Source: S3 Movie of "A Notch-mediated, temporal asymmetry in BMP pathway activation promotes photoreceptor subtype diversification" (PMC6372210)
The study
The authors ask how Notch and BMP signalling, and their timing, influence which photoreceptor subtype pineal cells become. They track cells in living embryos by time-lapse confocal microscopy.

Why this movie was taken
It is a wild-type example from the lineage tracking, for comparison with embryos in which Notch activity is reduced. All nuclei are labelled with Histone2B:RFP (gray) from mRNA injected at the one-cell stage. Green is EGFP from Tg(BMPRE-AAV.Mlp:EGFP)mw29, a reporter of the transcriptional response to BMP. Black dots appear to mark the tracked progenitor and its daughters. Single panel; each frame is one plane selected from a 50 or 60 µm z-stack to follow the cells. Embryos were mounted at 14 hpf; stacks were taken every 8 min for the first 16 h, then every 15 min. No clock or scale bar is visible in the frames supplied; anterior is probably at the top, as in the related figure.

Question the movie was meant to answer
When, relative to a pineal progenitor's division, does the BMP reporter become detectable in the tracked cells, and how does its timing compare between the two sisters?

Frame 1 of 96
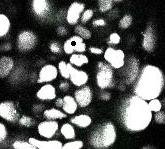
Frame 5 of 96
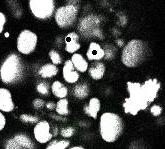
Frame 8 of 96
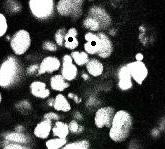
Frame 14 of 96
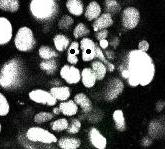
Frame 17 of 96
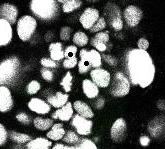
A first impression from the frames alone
Surface cell may enter mitosis but re-form a single nucleus; it may have been binucleate before. Seen: two very large nuclei abut here in frames 1-3, with a small round chromatin body beside the lower one. By frames 5-6 only one large, ragged, condensed chromatin mass is visible. In frame 8 it is two smooth, joined lobes with a small sphere, and by frame 9 it is one large nucleus with a posterior notch. No separate sister nucleus is seen in the planes shown. The notes read frame 8 as a division with one daughter lost from the plane. Inference: segregation may have failed, so that both chromatin sets returned to one nucleus. The two original nuclei may also have shared one cell and pooled their chromosomes. Binucleate cells in other tissues can pool chromosomes at mitosis, giving polyploid nuclei. The plane shifts between frames 3 and 5, so loss of the second nucleus from view is a serious alternative.

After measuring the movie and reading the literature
Two touching skin nuclei may divide as one
In one case, two very large touching nuclei beside the fish pineal gland gave way within one time step to a single chromosome mass that then began to separate, so the division did not simply fail, though whether the two nuclei shared one cell is untested.

What could not be tested comes first. There is no membrane or spindle label, only one chosen plane per time point, and a saturated red channel. Whether the two nuclei shared a cell, whether their chromosomes pooled, and how many spindles there were are all untested. The case is one event (n = 1).

Two unusually large nuclei touch each other beside the pineal field for four frames, probably in the surface epithelium (inferred from size, brightness and position). Each covers about 700-750 px. In the next 8-minute step both are gone and one condensed mass of about 800 px lies midway between their former positions. In frame 6 it is V-shaped.

The stills given to the first reader omitted frame 7, which changes the story. It contains two condensed groups, 650 and 245 px, about 31 px apart, the smaller blurred near the right border. Chromatin did separate, so a simple failed division is not supported. The smaller group then leaves the plane or crop; a dim object at lower right could be the sister but cannot be identified. The remaining nucleus is notched in frame 9, shows two lobes at different depths in frames 42-45, which might be two touching nuclei, and keeps a small satellite until about frame 89.

A binucleate cell dividing as one is my preferred reading, at about 50%. In its favour, the mass sits at the midpoint and is larger than one nucleus, whereas five or six mitotic figures in the sister movies are smaller than typical nuclei there. Four of five large nuclei on the left stayed in view across the critical step.

Several measurements count against it. That step is the second weakest of 11 frame matches. A grey nucleus beside the pair grew and the round body shrank, so the plane moved. The size argument weakens at a higher threshold, where the mass is 598-641 px. The two frame-7 groups are unequal. The control cells are small and deep, and one was not tracked continuously. Two neighbouring cells, one lost from view or both dividing together, therefore remain serious alternatives (about 40% together).

No similar event was seen in 3 of 3 other movies, which were sampled rather than searched fully. The paper does not mention these cells; its Fig 6D-F shows before and after but skips the mitosis. Mitotically active binucleate surface cells are already published for zebrafish rab25 mutants (PMC8034978). What might be new is only a single candidate in a nominally wild-type, later embryo.

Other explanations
1. Two mononucleate neighbours, one dividing and the other leaving the plane (about 25%). For: hand-selected planes, no membranes, and a plane change at 4->5 shown by the grey nucleus (134 to 212 px) and the round body (90 to 76 px). Against: the mass is at the midpoint of the pair and larger than expected for one nucleus; 4 of 5 left-hand nuclei stayed in view.
2. Two neighbours dividing synchronously with touching plates (about 15%). For: the V shape in frame 6, and the lobes at different depths in frames 42-45, which could be two nuclei. Against: no cleft in the mass in frame 5; four daughters are not seen, although the crop edge limits this; the lobes stay in contact for most of the movie.
3. Failed segregation, all chromatin returning to one nucleus (about 7%). For: no sister nucleus is confirmed, and chromatin could have rejoined in the 8 min between frames 7 and 8. Against: separate groups in frame 7, and no gain in area (606 px in frame 8 against 650 + 245).
4. Dying or fragmenting cell (about 3%). Against: a smooth nucleus persists for more than 75 frames.
Sister identity: a grey out-of-focus object near (154,130), frames 14-39, could be the sister, but it stays dimmer and a grey object was nearby at (160,117) in frames 1-4; undecided.

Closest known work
PMC8034978 (opened, passages), the nearest: in zebrafish surface (EVL) cells of rab25 mutants, failed cytokinesis gives bi- and multinucleate cells that remain mitotically active, with multipolar divisions and fusing spindles. Same kind of event, if this is an EVL/periderm cell. Differs: mutants at epiboly, with membrane and spindle labels. Left as new here: at most one unlabelled candidate in a nominally wild-type embryo after about 14 hpf.
PMC5355243 (opened, passages): binucleate human cells in culture divide in bipolar or multipolar fashion. Same logic; asbestos-treated cultured cells.
PMC7843634 (opened, passages): polyploid hepatocytes, binucleate ones included, undergo multipolar, ploidy-reducing mitosis. Same logic; liver.
PMC10958491 (not opened; abstract opening only): asynthetic fission of larval zebrafish superficial cells, a division without DNA replication; a different process at a later stage.

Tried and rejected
Simple failed mitosis: not supported because frame 7 has two condensed groups. Plane change at 4->5 as the sole cause of the missing nucleus: made less likely but not excluded. Grey object at lower right as the sister: undecided. Histone signal as a DNA measure: unusable, saturated. Automated search for ragged masses in all movies: mostly merged clumps, uninformative. Half-max segmentation could not split the touching pair, and several control seeds landed on other objects or merged clumps. One script failed on a software argument and was replaced by a check.

